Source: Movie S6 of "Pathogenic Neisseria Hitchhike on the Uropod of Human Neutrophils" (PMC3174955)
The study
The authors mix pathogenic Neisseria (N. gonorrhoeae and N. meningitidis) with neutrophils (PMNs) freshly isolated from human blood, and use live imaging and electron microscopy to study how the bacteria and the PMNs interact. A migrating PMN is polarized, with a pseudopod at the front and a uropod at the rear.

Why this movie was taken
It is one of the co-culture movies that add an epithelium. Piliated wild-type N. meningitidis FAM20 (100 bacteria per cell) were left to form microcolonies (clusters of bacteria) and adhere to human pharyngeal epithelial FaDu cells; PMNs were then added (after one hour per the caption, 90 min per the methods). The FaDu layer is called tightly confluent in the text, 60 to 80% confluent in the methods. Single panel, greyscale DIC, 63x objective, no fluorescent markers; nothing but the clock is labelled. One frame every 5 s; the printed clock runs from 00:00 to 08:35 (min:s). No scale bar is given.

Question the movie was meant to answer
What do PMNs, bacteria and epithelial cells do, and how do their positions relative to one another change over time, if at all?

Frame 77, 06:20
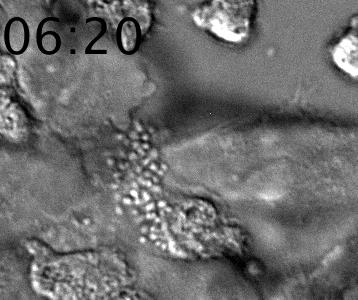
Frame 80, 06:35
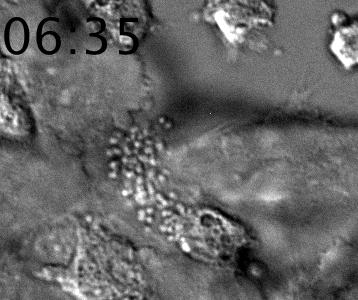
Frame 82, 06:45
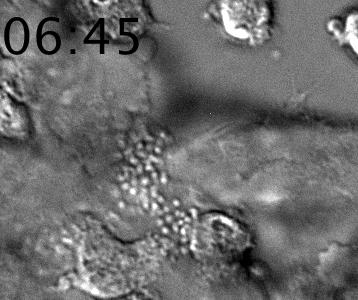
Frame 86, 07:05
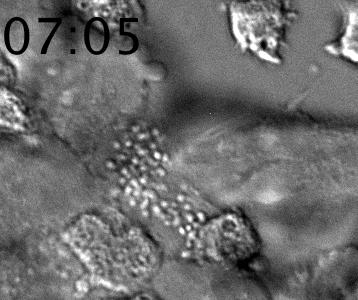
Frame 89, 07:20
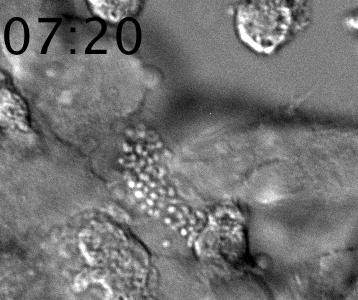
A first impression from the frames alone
PMN holds the microcolony on its trailing, uropod-like end and tows it while both stay outside each other. From 06:20 the PMN's ragged front points away from the bacteria, while cocci stay on the opposite smooth end and are drawn into a stream behind it. At 08:00 a tapering fan of perhaps twenty cocci lies outside a sharp cell margin. Bacteria at the front would be expected to be engulfed. Retention at the rear would let a colony be dragged by a motile PMN while avoiding the phagocytic front. A uropod identity is inferred from shape and direction only.

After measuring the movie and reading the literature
White cell drags bacteria on its rear end
For about half a minute one crawling human neutrophil keeps meningococci at its back end and pulls out a short strand of them while most of the cluster stays put; this is the "hitchhiking on the uropod" that the source paper is named for and draws from this same movie.

Two parts of the first reader's claim fail. The microcolony is not towed: its main mass stays within about 15 px while the PMN's distance from it grows from 83 to 124 px by frame 97. Nor do the bacteria stay at the rear to the end: in 4 of 4 frames from 101 to 104 the rear is not the fullest side, and a ragged edge lies beside the cocci.

What holds is shorter. In one PMN, over about 35 s from 06:20, the cell moves some 33 px to the lower right. In 9 of 9 sampled frames from 77 to 92, a count made all round the cell finds most cocci-like spots on the rear side. As the cell advances, the area behind it empties from 7 cocci to 2 and the area further on fills from 0 to 9 by frame 81. Moving the cocci by the cell's own step predicts the next frame better than leaving them still in 5 of 7 steps, clearly in 2. The epithelium is still.

This evidence is moderate. Small boxes placed wholly outside the cell followed it in only 2 of 9 cases, so I do not rely on the earlier large-box match, which included the cell edge. Uncovering of hidden bacteria, or pulling by the bacteria's own pili, is not fully excluded; the strand refills at frames 102-104 when the cell is not advancing.

By eye, 3 of 4 other movies show bacteria at the trailing end: S1, S3 and S5. In S4 the cell is held instead. No mutant movie was supplied.

The best explanation is adhesion by pili to the uropod. The movie shows position and displacement only. Uropod identity, pili and avoidance of engulfment are untested here. The paper supports pili with TIRF, electron microscopy and mutants, and it reports uptake through the uropod, so avoidance is not absolute.

The paper, PMC3174955, already says this. Its title is 'Pathogenic Neisseria Hitchhike on the Uropod of Human Neutrophils', its text cites this movie for it, and Figure 8C colours this sequence, marks the front opposite the bacteria and draws the colony in two parts. What remains is a small correction from one event: a strand moved, not the colony.

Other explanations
1. Cocci lay over or under the PMN and were uncovered as it withdrew, ~0.12. For: single plane, cocci and PMN edge overlap at frames 77-79, only 2 of 9 outside boxes followed the cell. Against: the old area emptied 7 to 2 while the new one filled 0 to 9; uncovering alone would not empty it.
2. Cocci moved by their own pilus retraction along the border, ~0.1. For: the strand refills at 102-104 with no PMN advance. Against: forward shift matching the PMN step is best in 5 of 7 steps while it advances. Not excluded as a contribution; delta-pilT adherence does not test traction.
3. The bacteria-bearing side is a front or phagocytic cup: ~0.03 for frames 77-92; undecided (~0.3) for 101-104, where a ragged edge sits beside the cocci.
4. Drift, splice or display artefact, <0.01.

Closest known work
PMC3174955 (opened, the source): same observation, same interpretation, same movie. Left as new: only the measurement that a strand, not the colony, moved.
Densen and Mandell (its ref 41, seen only through it): piliated gonococci stay on the PMN surface; no uropod or towing.
PMC2642725 and PMC4449605 (search abstracts only, not opened): colony cohesion under flow, and pilus-driven motility; no PMN towing.

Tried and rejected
- Large-box co-motion of the strand: box overlapped the PMN edge. Small boxes wholly outside: 2 of 9 followed. Not used as proof.
- Bearings from a check: one-sided search area; replaced by the all-angle count.
- Largest-gap test: contaminated by PMN granules; replaced by strand occupancy.
- Kymograph: too jittery at 5 s.
- Colony and frames 94-98 strand matching: r 0.4-0.5.
- S5: PMN tracked (-35,+22) px, r=0.75; colony r=0.27; S4 boxes slipped.
- Upper-left drift region spoiled early by a PMN and clock.
- Six searches found no second paper on PMN-uropod towing of Neisseria.

